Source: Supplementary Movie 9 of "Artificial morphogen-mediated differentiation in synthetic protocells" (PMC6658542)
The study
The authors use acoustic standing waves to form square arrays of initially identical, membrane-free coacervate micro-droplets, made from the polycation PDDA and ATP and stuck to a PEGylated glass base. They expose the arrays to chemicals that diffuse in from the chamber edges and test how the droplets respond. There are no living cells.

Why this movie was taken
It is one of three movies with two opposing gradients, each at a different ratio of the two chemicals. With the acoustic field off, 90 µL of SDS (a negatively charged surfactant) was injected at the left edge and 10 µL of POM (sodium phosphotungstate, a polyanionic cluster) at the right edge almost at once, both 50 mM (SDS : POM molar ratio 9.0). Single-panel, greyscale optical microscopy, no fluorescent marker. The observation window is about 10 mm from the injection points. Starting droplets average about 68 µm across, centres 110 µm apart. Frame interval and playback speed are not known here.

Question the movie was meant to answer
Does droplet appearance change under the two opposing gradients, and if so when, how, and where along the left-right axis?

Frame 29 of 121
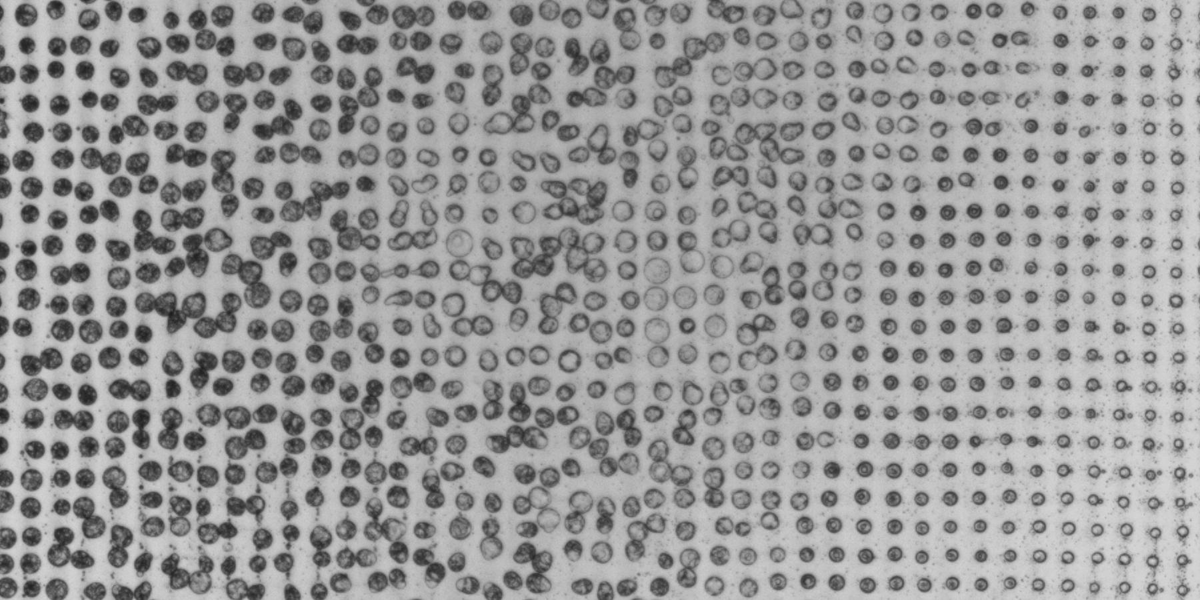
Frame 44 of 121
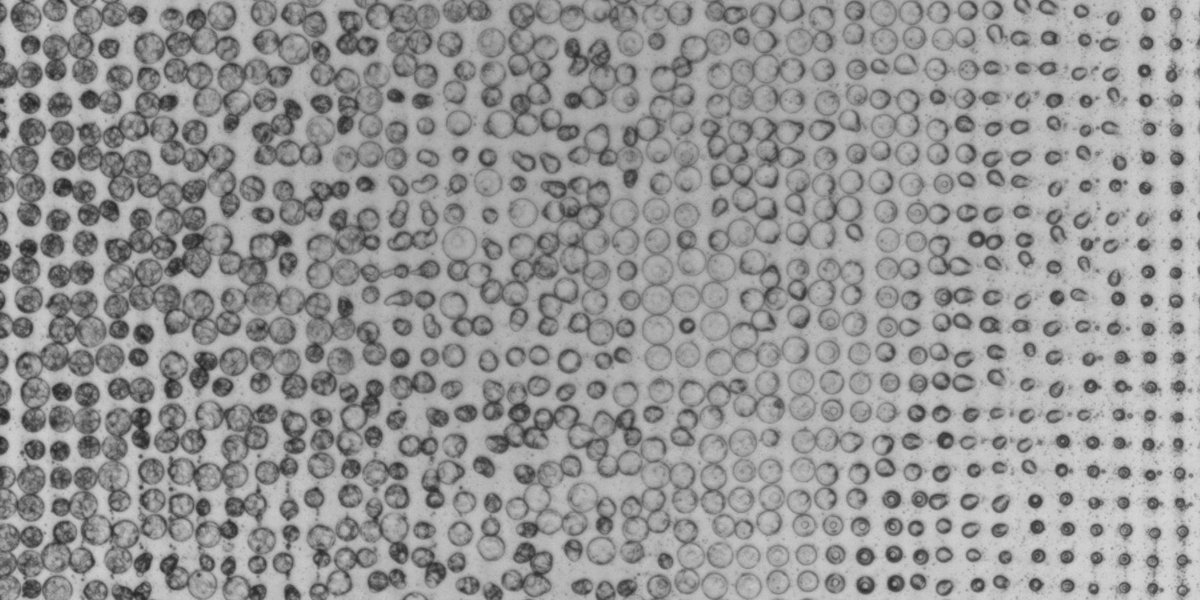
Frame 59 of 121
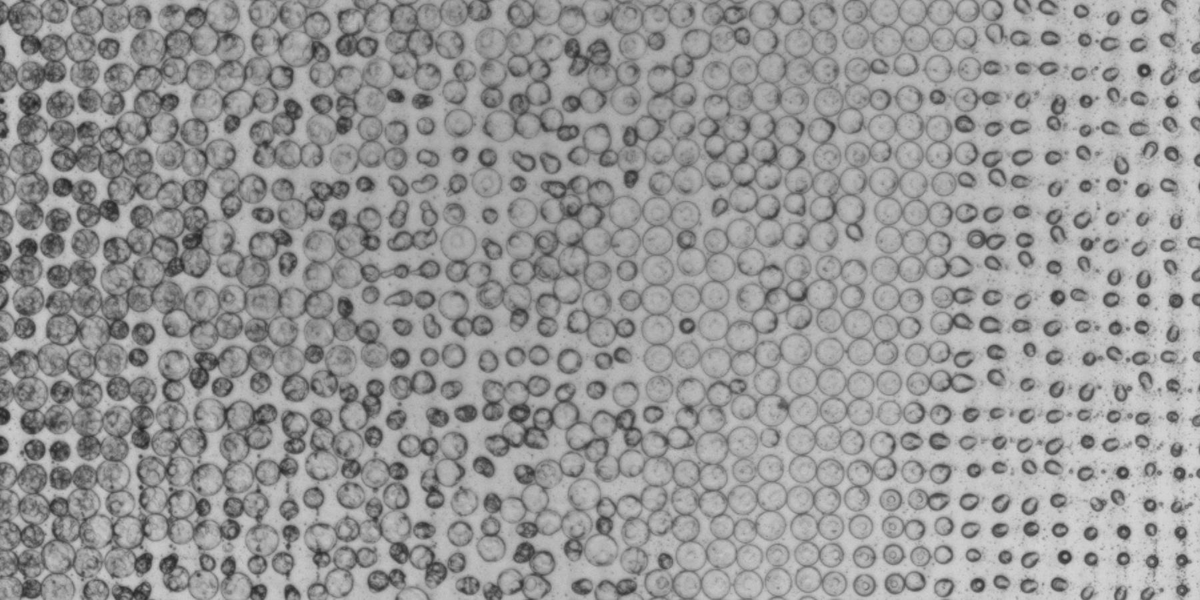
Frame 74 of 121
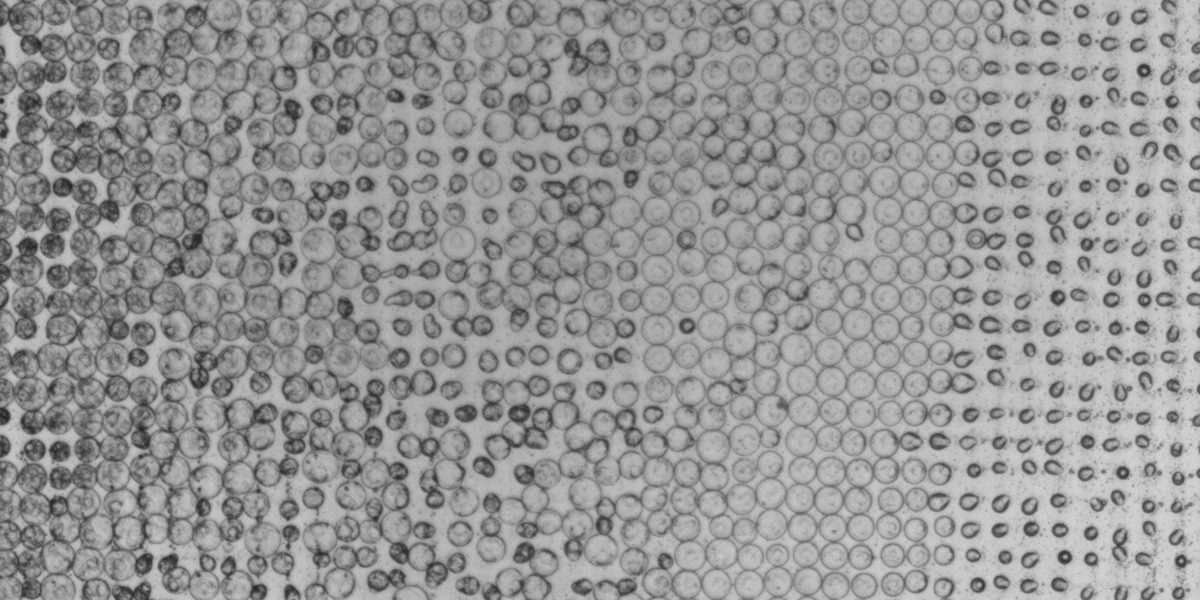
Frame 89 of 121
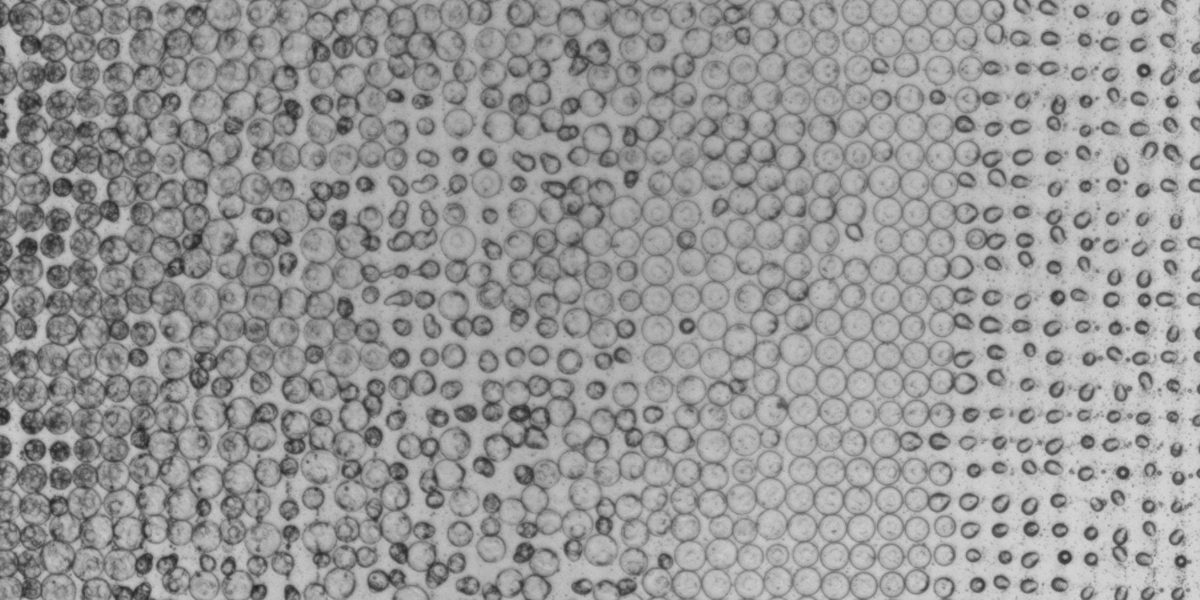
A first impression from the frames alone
The reaction reaches the border at different times and by different routes, yet the border ends nearly straight. Frames: in the upper rows droplets darken, bulge and pale early (frames 25-44). In the lower rows they become compact dark rings that stay on site (frames 35-49) and inflate later. Despite the tilted advance, the final border runs almost perpendicular to the SDS-POM axis in all rows (frames 62-121). Inference: near the border, position along the axis, and so probably local composition, decides the end state more than arrival time or intermediate shape. This limits the idea that outcome simply records early history.

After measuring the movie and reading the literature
Slanted reaction front leaves a nearly upright border
In one movie of artificial cells the reaction crossed the array on a strong slant, yet the final border between large pale vesicles and small dark ones kept only about a fifth of that slant; the one comparable movie, made with less surfactant, did not repeat this.

First, what the claim lacks: concentrations were not imaged, there is no second movie at this ratio, and the one comparable movie came out against it (0 of 1).

The first reader saw that droplets near the POM-side border react at different times in different rows, yet the border between large pale vesicles and small dark balloons ends nearly straight. I indexed 21 rows and followed each site.

The timing claim holds. At the border columns the bottom five rows darken about 9.5 frames, roughly 48 s, after the top five. The line of equal darkening time crossing the border leans by 230 pixels over 20 rows; it becomes steeper further right, leaning only 78 pixels by frame 36. The final border leans 38-50 pixels, or 1.0-1.6 columns (2 of 5 size thresholds significant). It is not straight: it leans the same way, about a fifth as much, and follows the front row by row (rho 0.54).

The two routes are real but not cleanly separated. Among 105 droplets near the border, column predicts final state better (AUC 0.94) than darkening time (0.67) or abruptness of change (0.85). Of abruptly changing droplets, 30 of 37 ended large in columns 8-11 and 10 of 81 in columns 12-15, bands chosen after seeing the border. A balloon-like stage therefore does not fix the outcome. History is not empty: all 47 gradual inflaters in columns 8-11 ended large, history improves prediction over columns 8-16, and within columns 10-13 earlier droplets end larger, a trend not detectable once row is removed. Initial size shows no significant effect within columns.

Movie 8, with less SDS, has the same type of border strongly slanted (-261 pixels), tracking both the darkening front (r 0.90-0.93) and a zone of larger droplets in frame 1. Loss of slant is therefore not general to these gradients.

Seen: the loss of slant in one movie, and column as the better predictor. Untested: the cause. My best explanation for this movie, about 55%, is that the border reports where SDS later becomes sufficient while darkening reports first arrival. It fits the paper's concentration landscape, its statement that fate depends on spatial location, and its largely transient balloon population. In the parts I opened, the paper does not compare front with border; Supplementary Fig. 30 I know only from its caption. A bacterial circuit already shows history-set and concentration-set boundaries by regime. I rate this a modest, partly confirmed result.

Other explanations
1) Arrival time or early exposure sets fate. For: Movie 8, where the border follows the early front and the frame-1 zone of larger droplets; residual tilt, within-column trend and history gain in Movie 9. Against: onset AUC only 0.67 near the border, and most of the slant is lost. About 20% as the main cause in Movie 9. Movie 8 cannot separate it from a slanted SDS profile.
2) The front is simply straighter later, so a later wave than the darkening wave, itself upright, draws the border. For: isochrones flatten to -78 px by frame 36. This is close to the best explanation, but needs no composition threshold. Not separable here; about 10%.
3) Starting droplet size. For: radius falls left to right (5.8 to 4.8 px), AUC 0.64-0.81. Against: weaker than column, no significant within-column relation (rho 0.04-0.31, p>0.17). About 5%.
4) Neighbour competition, local depletion or crowding. For: large vesicles touch and fill the lattice. Not tested. About 7%.
5) Measurement artefact. Lattice skew is only about +6 px over 20 rows and opposite in sign; drift ends by frame 7. Under 3%.

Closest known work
Nearest, opened: PMC6658542 (source). Same data, and the same idea that local composition and position set morphology. Left as new: the measured loss of slant between front and final border at ratio 9.0 (one movie), and its absence at 2.3 (one movie).
PMC7608687 (synthetic bistable circuit in E. coli, opened): asks whether a boundary under transient opposing gradients is set by history or by final concentration, and shows both, by regime, with measured hysteresis. Here there is no circuit and no concentration readout.
PMC8195430 (theory of bistable boundaries under time-varying gradients, abstract only): gene expression.
PMC6941959 (Ru-based polyoxometalate coacervate vesicles, abstract only): similar vesicles; the abstract has no gradient-border comparison.

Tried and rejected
Plane fits of transformation time were unstable (sign of the x slope flipped between column ranges) and discarded. Outline filling missed pale vesicles and was replaced by a ring detector with three hand corrections; its first run returned nothing. Movie 8 isochrones at frames 66 and 82 are clipped by the measured area and not used; frames 74 and 78 are partly clipped in upper rows, so their tilts are probably underestimates. The Movie 8 initial-size step is noisy. The abruptness score mixes movement out of a fixed disk with change of shape, so route counts are approximate. Cross-validation was over droplets, not rows, and neighbours are not independent. Movie 8 and 9 borders were hand-read. Movie 10's balloon/spherical border was viewed, not measured. Movies 6 and 7 (single gradients) were not examined.

